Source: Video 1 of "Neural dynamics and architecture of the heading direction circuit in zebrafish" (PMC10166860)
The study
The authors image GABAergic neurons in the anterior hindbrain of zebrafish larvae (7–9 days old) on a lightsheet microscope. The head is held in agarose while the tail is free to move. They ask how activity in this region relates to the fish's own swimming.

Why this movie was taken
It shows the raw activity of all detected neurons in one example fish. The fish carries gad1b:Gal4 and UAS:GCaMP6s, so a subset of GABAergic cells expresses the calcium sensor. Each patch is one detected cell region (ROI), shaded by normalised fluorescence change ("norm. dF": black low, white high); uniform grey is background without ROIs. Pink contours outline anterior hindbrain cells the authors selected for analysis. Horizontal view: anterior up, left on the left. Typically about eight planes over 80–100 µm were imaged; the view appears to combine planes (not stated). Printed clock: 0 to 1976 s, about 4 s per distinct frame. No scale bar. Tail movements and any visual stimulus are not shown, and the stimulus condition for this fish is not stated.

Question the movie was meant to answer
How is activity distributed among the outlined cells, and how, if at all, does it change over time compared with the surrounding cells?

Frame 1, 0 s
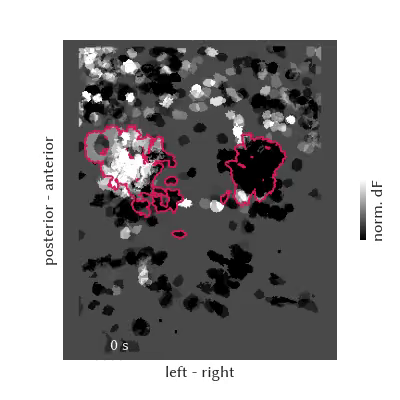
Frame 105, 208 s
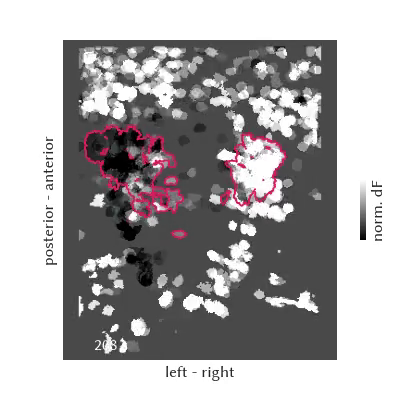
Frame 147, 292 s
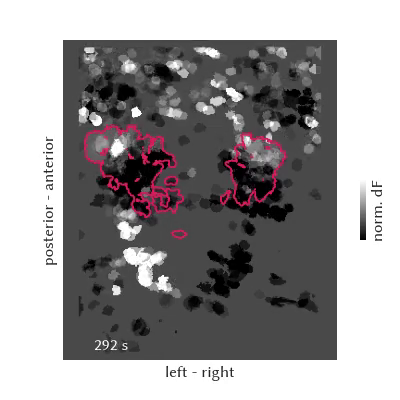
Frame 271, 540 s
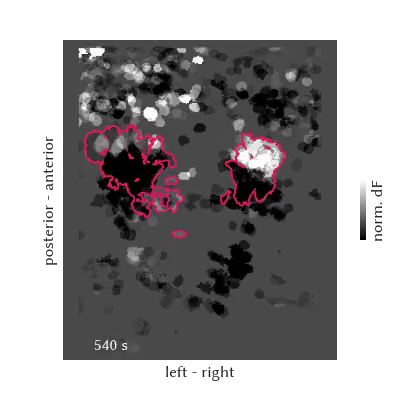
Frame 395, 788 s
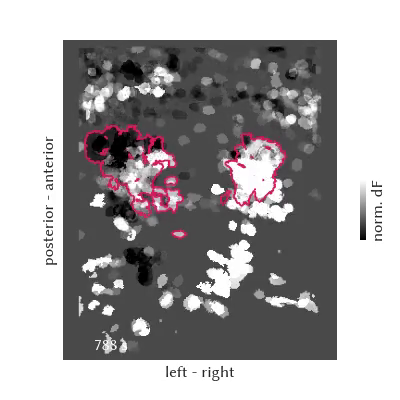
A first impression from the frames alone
One localised activity zone circulates around a bilateral GABAergic population, in both directions, with opposite cells suppressed. Seen: the left core is active at 0 s, the whole right cluster at 56 s, and both posterior parts at 168, 732 and 1242 s. The left anterior cells are active at 338 and 1712 s, and the right anterior cells at 540, 620 and 1750 s. Cells roughly opposite the zone are very low each time. The notes follow full or nearly full circuits in both directions, and cells keep nearly the same order in both halves of the movie. Surrounding cells show no such order. The background does not mention this pattern. Inference: a ring-shaped network stores a circular variable, with the anatomy laid out roughly like the ring. It differs from a simple left-right oscillator because anterior and posterior bilateral states occur between the one-sided ones.

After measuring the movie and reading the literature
A compass-like activity bump circles fish hindbrain neurons
In this one larval zebrafish a patch of activity travels both ways around a two-sided group of inhibitory neurons, but this is the main result of the source paper, which identifies it as the fish's internal sense of heading.

Two parts of the idea cannot be tested in this movie: that the variable follows turning, because no tail trace is shown, and that opposite cells are inhibited, because nothing is perturbed. What can be tested holds in the one fish shown.

The outlined cells behave as a ring. Activity passes from right anterior to right posterior, left posterior and left anterior, or in reverse, and the first reader's frames fall where stated. Labels taken from one half of the movie predict other units in the other half with R2 of 0.83 and 0.67. A left-right model reaches 0.53 and 0.39, shuffled labels 0.27 and 0.15. The left and right clusters carry the same phase in held-out data. Counting only unambiguous steps, the bump travels more than two turns one way in two stretches and one and a half turns back in one.

Some measurements limit this. Only 196 of 284 units have a strongly anticorrelated partner, and coarse opposite quarters are only weakly opposed. A shared signal mixes into the second and third components. Cells opposite the bump are dark in 96% of frames, but on a normalised, clipped scale. After about 1800 s the bump is too weak to follow. Unselected cells of the region contain the ring only beneath a shared signal, and cells outside the outlines do not carry it, as expected if the authors' selection was nearly complete. Selection alone does not create it: the most anticorrelated cells of rhombomere 2/3 or tectum form no ring.

The interpretation is right, and the source paper states it. The legend names this as the Fig. 1 example fish, and the text cites this video for a bump moving in either direction. Fig. 1 plots the propagation, circular trajectory, anatomical order and sorted traces. Extended Data Fig. 2 gives the unselected test the reader proposed, Extended Data Fig. 3 all fish, and Fig. 3 and Extended Data Fig. 5 the comparison with integrated turning. Topography is loose in several fish, and the network was found in about 20-30% of animals. Reciprocal connections between antiphase cells are the paper's evidence for the mechanism. The nearest earlier circuit I opened, ARTR, alternates between two sides.

The finding is real and correctly read, and it is the headline of the source paper. Nothing new remains.

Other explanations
1. Left-right oscillator (ARTR-like), about 2%. For: a left-right model explains 0.53 and 0.39 of held-out variance. Against: the ring explains 0.83 and 0.67, there are bilateral anterior and posterior states and full circuits, and the paper finds phase does not predict swim direction.
2. Selection artefact, about 2%. For: cells were chosen by anticorrelation with a hand-adjusted threshold and some were then excluded by eye; non-outlined cells lack the ring. Against: taking the most anticorrelated units of each region does not manufacture a ring. In rhombomere 2/3 they leave a 183 deg gap, in tectum a poor circle (CV 0.31); even inside the outlines this strict rule leaves a 143 deg gap, so the full ring is not simply produced by the rule. Extended Data Fig. 2 shows the ring without selection.
3. Display artefact, about 1%. Against: no repeated consecutive frames; phase survives coarse thresholding.
4. Eye position or swim signal as main driver, about 2%; not testable in the movie. The paper finds low-amplitude gaze modulation between swims and much weaker prediction from gaze than from heading.

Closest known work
PMC10166860 (source, opened): the same finding in the same recording, plus 31 fish, tail behaviour and electron microscopy. Nothing is left as new.
PMC4841782 (ARTR, opened in extracts): bilateral clusters, lateral ones GABAergic, in rhombomeres 2-3; antiphasic left/right and tied to turn direction, not a rotating bump.
PMC5306390 and PMC12321575 (fly heading system, search abstracts only): the same class of bump dynamics in another animal.
Searches in checks showed no earlier zebrafish report of a rotating bump.

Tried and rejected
PCA on all ROIs: no clean ring. PC1/2 of unselected anterior hindbrain: 0.59 agreement, 0.92 in PC2/3. Non-outlined anterior hindbrain alone: at most 0.33. My first statement that PC3 is the common-mode signal: withdrawn, it is mixed over PC2 and PC3. Raw circuit count of 4 and 2: replaced by the filtered excursions. Left-right agreement with labels from the whole movie (0.91): replaced by the held-out version. Antiphase partner offset of 168 deg: not used as evidence, since phase comes from the same correlations. Small circle residual in rhombomere 2/3 (0.10): not a ring, 161 deg gap.

